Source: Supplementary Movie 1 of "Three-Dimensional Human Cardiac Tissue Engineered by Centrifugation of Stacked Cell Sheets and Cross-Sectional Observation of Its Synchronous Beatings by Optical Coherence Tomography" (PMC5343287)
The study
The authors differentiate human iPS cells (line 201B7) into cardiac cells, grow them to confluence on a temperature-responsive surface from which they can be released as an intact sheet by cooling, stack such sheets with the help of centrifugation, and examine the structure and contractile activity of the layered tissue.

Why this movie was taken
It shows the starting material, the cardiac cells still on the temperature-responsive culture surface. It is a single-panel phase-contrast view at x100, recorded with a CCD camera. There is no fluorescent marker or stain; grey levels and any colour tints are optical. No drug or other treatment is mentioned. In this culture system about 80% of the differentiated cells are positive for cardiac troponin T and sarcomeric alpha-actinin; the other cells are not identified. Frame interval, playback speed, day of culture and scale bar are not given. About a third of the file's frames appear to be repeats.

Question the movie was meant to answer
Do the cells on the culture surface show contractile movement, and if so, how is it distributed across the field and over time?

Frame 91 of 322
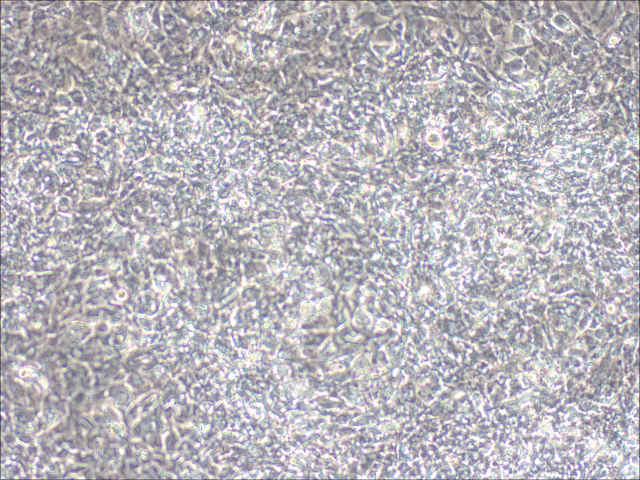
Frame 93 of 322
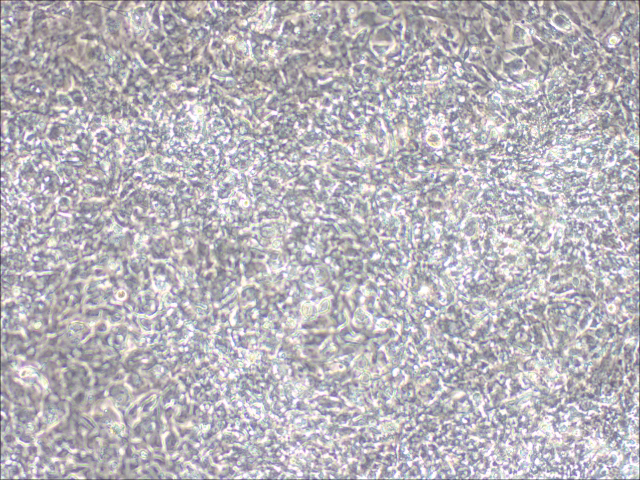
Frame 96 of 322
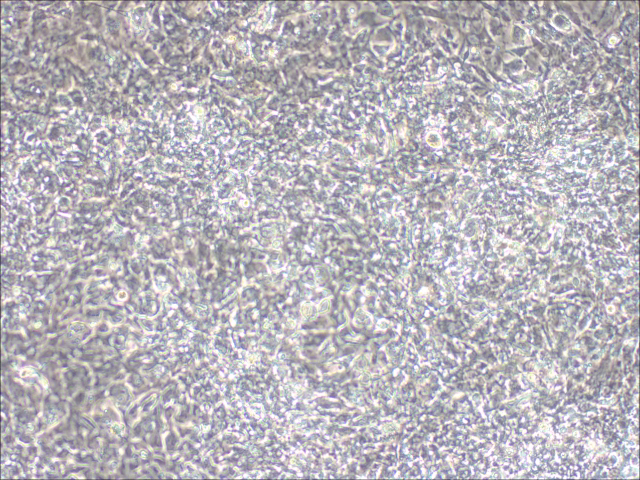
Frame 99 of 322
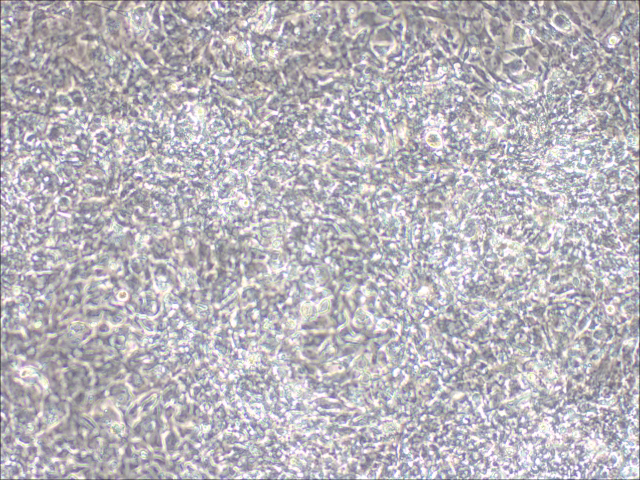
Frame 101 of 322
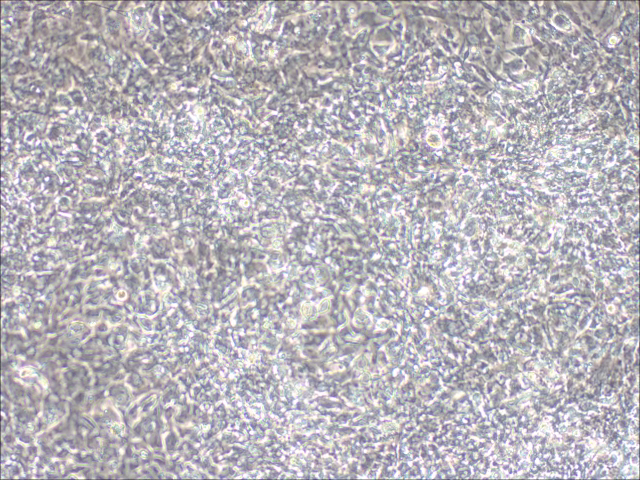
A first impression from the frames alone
Timing is uniform but mechanics are patchy: multiple contraction foci pull on stretched tissue. Seen: stroke size and direction differ between patches within the same beat. The two active regions approach each other, the flatter marginal cells move less and the central pair barely moves. The earlier analysis counted about twenty convergent foci; I carry that count over because these sheets alone cannot confirm it. Inference: local cardiomyocyte density, myofibril alignment, adhesion or non-muscle cells set a mechanical map that repeats from beat to beat. In a sheet meant for release and stacking, such a map could predict where it shrinks or tears.

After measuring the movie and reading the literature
Heart-cell layer contracts at fixed, repeating spots
In one filmed field of human iPS-derived heart cells attached to their dish, every one of 23 measured beats drew tissue together at the same spots (19 of 21 confirmed by two tracking methods) and spread it apart between them.

What cannot be tested comes first. The movie has no stain, force, calcium or release sequence, and it is a single field. Why some patches win, and whether the map predicts tearing, therefore stay open.

What is seen is firm. A confluent layer glued to a dish cannot shrink as a whole, so unequal pull must appear as gathering in some places and spreading in others. After a title card the movie holds about 23.6 beats. Tracked displacement is 0.96 px rms per stroke against 0.07 px between successive rest phases, and the divergence maps of 23 beats are almost identical (lowest r 0.981). Of 21 foci at one smoothing scale, 19 recur in 23 of 23 beats with a second, independent tracker; two do not stand as separate foci (2 and 6 beats). The reader's refuting outcome, wandering foci, is excluded for this recording. The number is not a tissue constant: 25 to 11 by smoothing.

Fixed texture could mimic stability, so I tested it: fine and coarse image bands agree, and synthetic uniform shifts give 70-fold less divergence. Some focus change or doming may contribute, since foci brighten in systole and 22% of the image change is not lateral motion.

Foci gather by about 2-6% in area and the zones between spread by 2-4%, nearly cancelling. Spread zones recoil about 0.4 frame later. Passive stretch by stronger neighbours explains this, by inference. That the inward phase is contraction is likely rather than shown: 17 of 21 foci rise faster than they fall, but the ratio over resampled beats, 0.93-1.65, includes one.

Three of the reader's statements need narrowing. Timing is near-uniform, with reproducible delays of about 10% of a beat, and a second strain component of 10%. The two active regions approach only in their horizontal part. Margins are not generally quieter: the right one is the strongest, though the centre and sampled corners move less. Visible texture explains little.

The source paper says only that the cells beat 'spontaneously and synchronously'; none of its five figures maps this field, and its three OCT movies cannot test in-plane strain. The nearest opened paper, PMC9299844, already shows heterogeneous motion of such layers on rigid dishes with a shortening-stretching model; others report multiple contraction sites and compression flanked by tension. What is left is a beat-by-beat fixed map on a release surface, in one field: a modest new case of a known kind.

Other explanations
(1) Tracking bias, texture or stage motion: for - fixed texture could give reproducible bias; against - two trackers on all 23 beats, two texture bands, synthetic shifts, small drift. <1%.
(2) Inverted sign (the inward phase is relaxation): for - no calcium or voltage, net divergence about zero, bootstrap of rise/decline ratio includes 1, and 4 of 21 foci show the opposite asymmetry; against - 17 of 21 foci and 84% of points rise faster than they fall, compressive peaks exceed tensile (skew -0.42). About 8%; the fixed map itself would remain.
(3) Pattern made by activation delays: for - reproducible delays of about 10% of a beat, second strain component 10%, lower-right-first trend over 21 foci (R2 0.47, p 0.004); against - the trend fails in the 14 strongest foci (p 0.18), one component carries 87% of strain variance, opposite strains coexist through the plateau. About 7% as main cause; likely as modifier.
(4) Focus or doming: for - foci brighten in systole (r -0.81 with divergence), which may be thickening or mere packing of bright features, and 22% of the image change is not explained by lateral motion; against - lateral strokes to about 2 px, 78% removed by warping. About 4% as sole cause; likely as a minor part.

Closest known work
Nearest: PMC9299844 (opened): hiPSC-CM monolayers on rigid plastic or glass move heterogeneously despite uniform action potentials; its model has high-calcium cells shortening while neighbours stretch. Same: attached layer, patchy mechanics under near-synchrony, shortening-stretching idea. Differs: it stresses multiphasic local time courses, whereas most waveforms here are single-peaked. Left as new: the beat-by-beat recurrence (23 of 23 beats) of a focus/stretch map, in one field, on a release surface; I did not see this in the passages read, and read only part of the paper.
PMC7511828 (opened by keyword): hiPSC-CM sheets, excitation spreads one way while contraction starts at multiple sites; concerns onset and pacing, not strain maps.
PMC6895104 (opened by keyword): compressive strain at a contraction centre with tensile strain on either side in beating cardiomyocyte tissue; other tissue, mainly one centre.
PMC5965888 (search listing only): contractile force of hiPSC cardiac cell sheet-tissue; not opened.

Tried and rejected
Strictly uniform timing: rejected, delays span about 10% of a beat. A secure wave direction: not claimed, trend fails in the 14 strongest foci. A unique 'about twenty' foci: scale-dependent, 11-25, and 2 of 21 not confirmed as separate by the second tracker. Secure proof of systole from waveform: bootstrap ratio includes 1. Lower motion at all margins: right margin is strongest. Visible texture as cause: weak only. Trend over beats: none evident, 0.885-0.99 px. OCT movies as replication: wrong signal. Absolute rate and micrometres: frame interval and scale not given.

